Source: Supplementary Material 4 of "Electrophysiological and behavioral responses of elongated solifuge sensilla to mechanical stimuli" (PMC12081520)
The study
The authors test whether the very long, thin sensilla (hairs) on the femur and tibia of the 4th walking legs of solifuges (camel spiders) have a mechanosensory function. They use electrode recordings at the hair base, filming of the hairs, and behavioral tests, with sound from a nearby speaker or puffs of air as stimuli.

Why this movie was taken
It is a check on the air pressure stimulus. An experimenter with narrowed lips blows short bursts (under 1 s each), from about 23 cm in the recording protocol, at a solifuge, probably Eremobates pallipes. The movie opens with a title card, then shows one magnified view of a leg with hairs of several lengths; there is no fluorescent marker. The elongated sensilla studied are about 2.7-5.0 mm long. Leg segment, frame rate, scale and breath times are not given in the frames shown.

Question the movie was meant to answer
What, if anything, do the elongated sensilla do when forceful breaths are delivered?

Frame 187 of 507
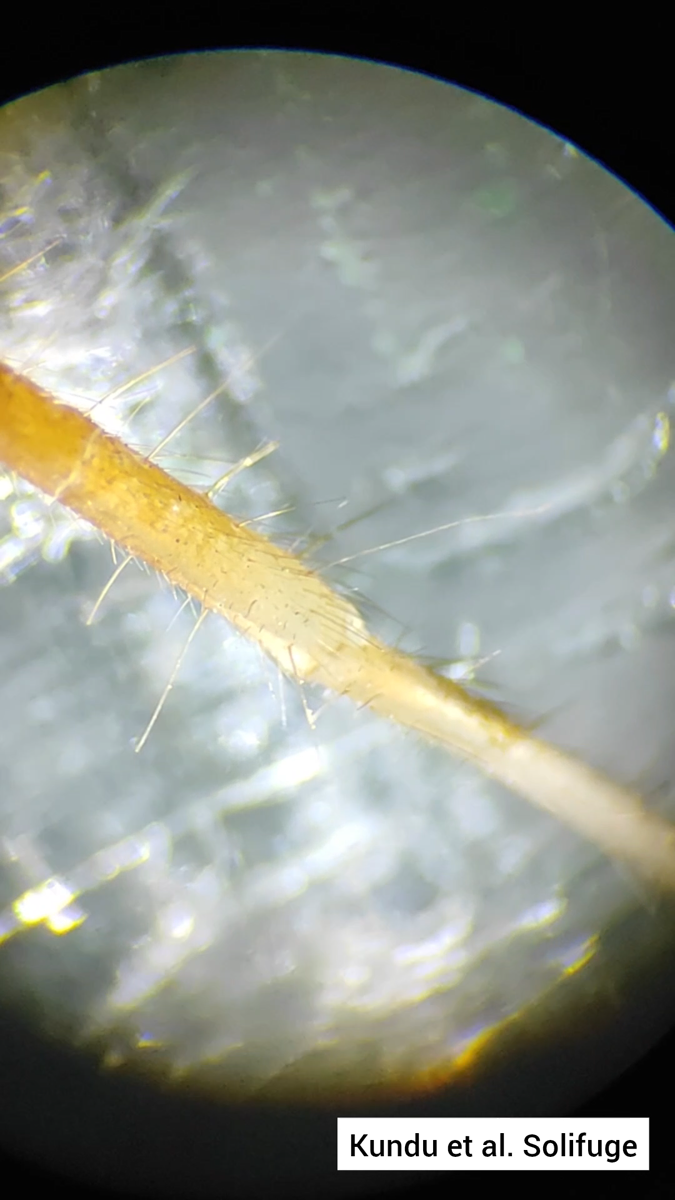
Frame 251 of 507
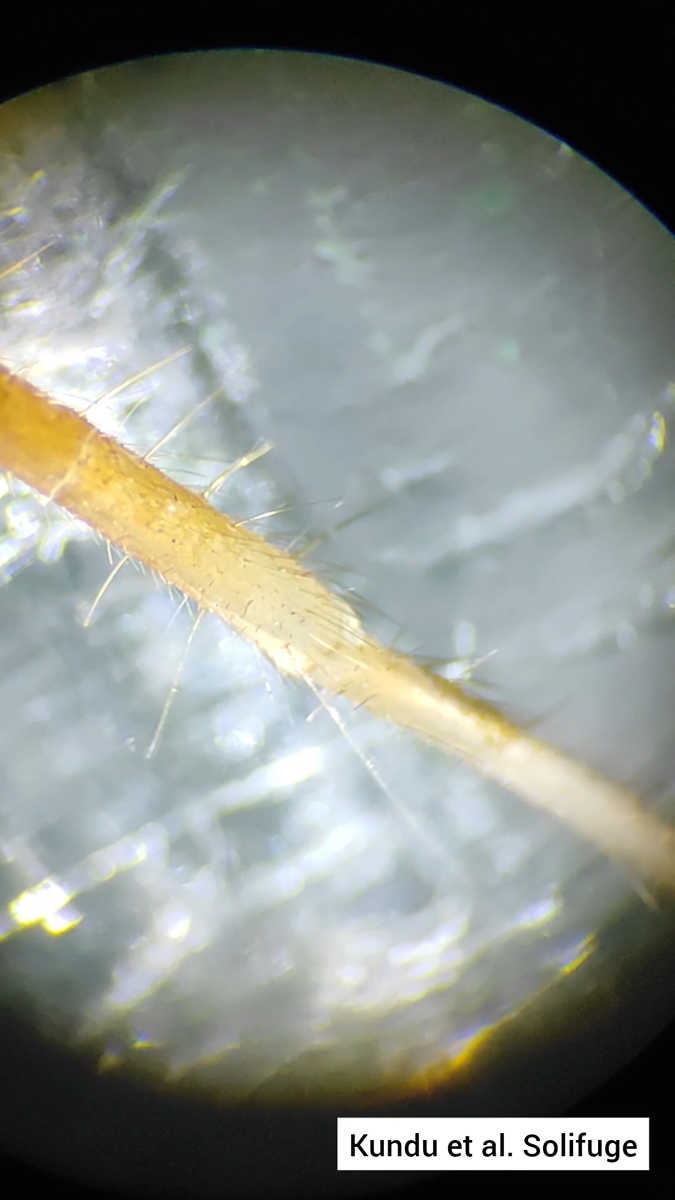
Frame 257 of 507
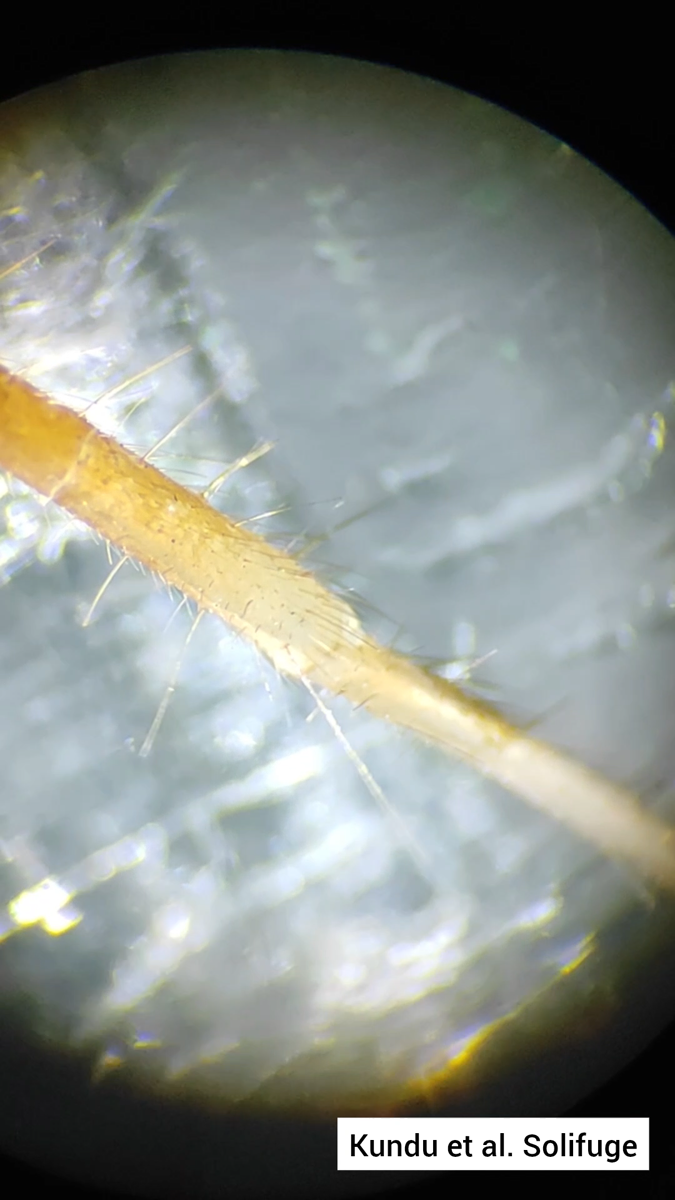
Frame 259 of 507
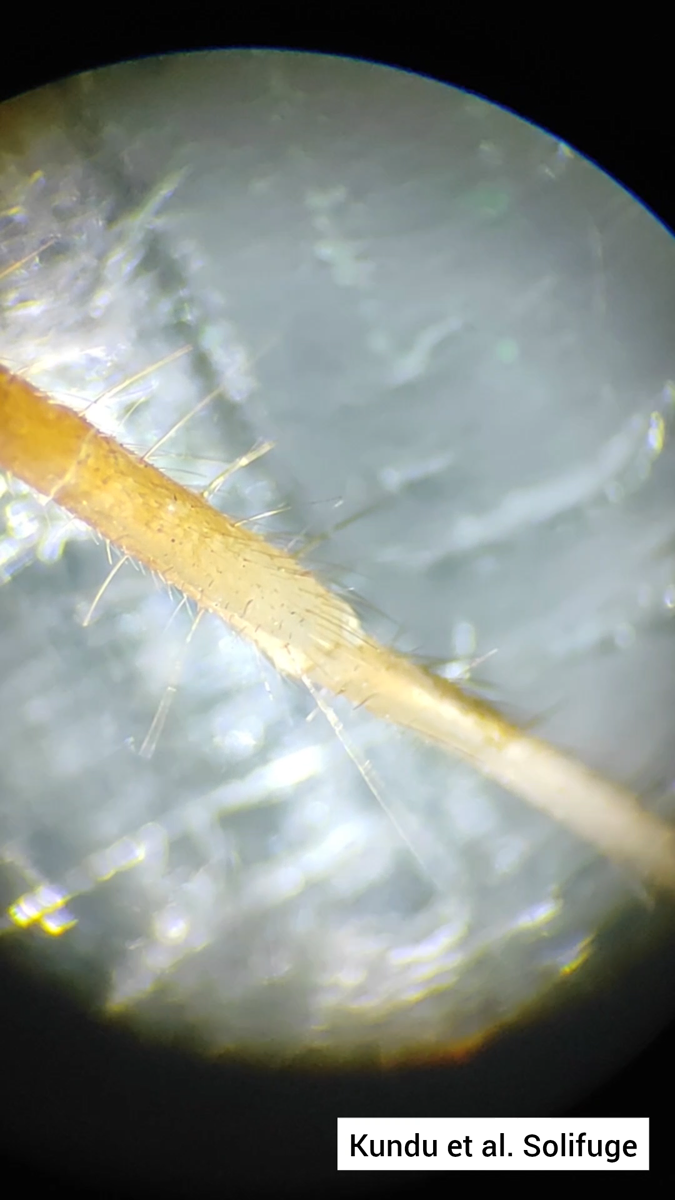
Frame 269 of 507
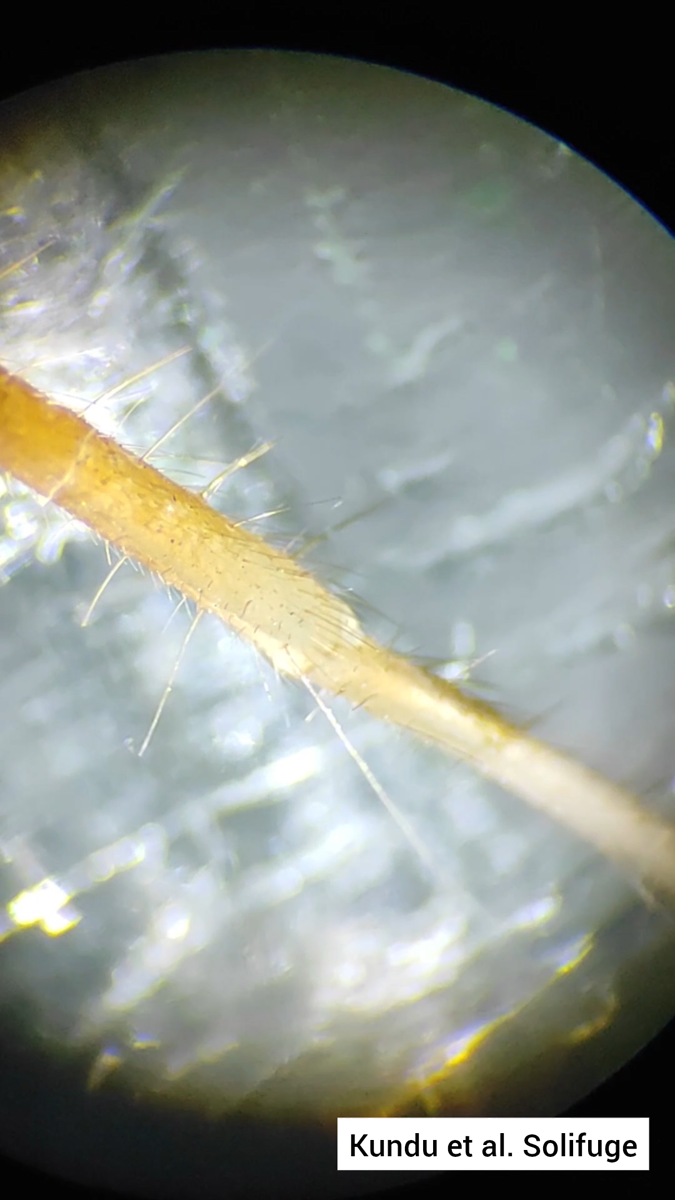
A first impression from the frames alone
Hairs of different length respond to the same breaths in changing proportion, as if dividing up the range of flow strength. Seen: in the push at 413-419 the lower long hair tilts almost 20 degrees while the mid-length hair moves only 1-2. At 164-184 the long hair gains only about 5 degrees more, but the mid-length hair moves about 8. Stout bristles stay at 0-4 degrees. Established: drag torque rises steeply with hair length, and short hairs sit in slower air near the cuticle. Inference: the longest hairs may approach their mechanical limit in flows that shorter hairs only begin to feel, so one patch of leg could cover weak to strong air movement. Jet direction may also have varied between breaths, and angles are projected.

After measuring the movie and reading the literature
Long and shorter hairs share breaths unequally
When one camel spider leg is blown on, a very long hair leans well over in all 13 gusts while a mid-length hair leans by very different amounts; mostly both lean more together, but a few gusts break that order, and what sets it was not tested.

What could not be tested comes first: air speed, jet direction, true hair lengths and receptor activity are not in the movie. The cause of the pattern is therefore inferred, and everything concerns one leg in one recording.

The pattern itself is there. I stabilised the leg and followed the lower long hair, the mid-length hair and three bristles through 13 gust windows. In 413-418 the long hair leans 14 degrees on average, at most 16.5 rather than almost 20, and the mid-length hair 1.1. In 163-183 they lean 20.6 and 8.7. The ratio runs from 0.08 to 0.42. The long hair exceeds 10 degrees in 13 of 13 windows; the lower stout bristle passes half a degree in 7. The upper stout bristle stays still, but a thinner one reaches 9.4 degrees.

Much of this is ordinary. The mid-length hair rises steeply with the long hair (slope about 2.3), and 57 of 78 window pairs rank alike. Of pairs that differ clearly in both hairs, 35 agree and 4 reverse, 3 of those involving window 384-397. Unequal compliance in a flow of varying strength explains this.

Something is left over. One fixed curve with a degree of tracking noise would give a fit of 0.78-0.85; the fit is 0.50, or about 0.6 after smoothing, and lag does not explain it. Bristles on both sides of the leg predict the mid-length hair in left-out windows better than the long hair does, in 11 and 12 of 13. Frames 207 (26.6 and 4.9 degrees) and 387 (15.2 and 8.1) show the contrast. Changing aim, place along the leg, or a swing out of the picture plane could do it. Against this, the push-identity test is not significant (p=0.06), and the bristles may merely share the mid-length hair's steep response.

A mechanical limit near 20 degrees is not supported, since the long hair passes 22 in 7 windows; one near 25 is not excluded. Length is a doubtful label: a short-looking fine hair leaves its resting line in all 13 windows, though its base is hidden. In the sound movie a small hair blurs and the lower long hair does not, but the upper long hair's value also rises near the field edge.

The paper plots only the long hair; SI. 5 could be read by caption only. The nearest paper opened, on cricket cerci, already ties hair length to air-current sensitivity. New here is only the unequal tilt on this solifuge leg. A sensory division of intensity is not shown.

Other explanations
(1) Division of flow strength by hair length with the long hair at a mechanical limit: 0.15. For: compressed long-hair tilt, stout bristles barely move; the rank order of windows is mostly what it predicts. Against: long hair passes 22 deg in 7/13 windows and 24 in 3/13, so no fixed stop near 20 in this plane, though a limit near 25 is not excluded. A short-looking fine hair leaves its resting line in 13/13 windows, the weak 413-418 included; its base is partly hidden and length unknown. In the 50 Hz movie one small hair blurs (4.5 to about 10) while the lower long hair does not (4.5 to 4.9); the upper long hair's value also rose (7.2 to 9-14) near the field edge, which goes against a clean contrast.
(2) Flat projection of a three-dimensional swing: 0.4 as a contributor. Long hair's visible length about 265 px at rest, 295 deflected, by eye.
(3) Strength alone plus tracking error: 0.15. Would need about 2.3 deg noise.
(4) Camera or registration artefact: below 0.05; the upper stout bristle stays at 0.
(5) Slow relaxation of the long hair: seen after gusts, but best lag inside gusts is zero.
Contributors overlap, so these do not sum to one.

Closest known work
Nearest: PMC3221685 (passages opened): cricket cercal hair length is a primary determinant of sensitivity to air currents; it cites Shimozawa and Kanou 1984a,b on range fractionation (titles only, not read). Same: mixed-length hairs in air flow. Different: insect hairs with known lengths and receptors.
PMC12081520 (passages opened): same movie, long hair only.
PMC7423416 (passages opened): boundary-layer model for bumblebee hairs. PMC3154198 (passages opened): whip spider filiform hairs; no length comparison found.
Left as new: only the measured unequal tilt of several hairs on one solifuge leg in the same breaths.

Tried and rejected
Push-identity test p=0.06, not relied on. Window-level reversals: only 4 of 39 clear pairs, 3 from one window, so the earlier stress on reversals is narrowed. Long hair beat neither bristle overall, but it predicted window 429-439 better than both, and window 139-141 better than the upper bristle. Upper long hair lost in gusts. Fine hair scored by presence on its resting line, not angle. Frames about 441-473 excluded. First full-stack script ran out of memory. Not possible here: flow speed, jet angle, second view, receptor recordings.

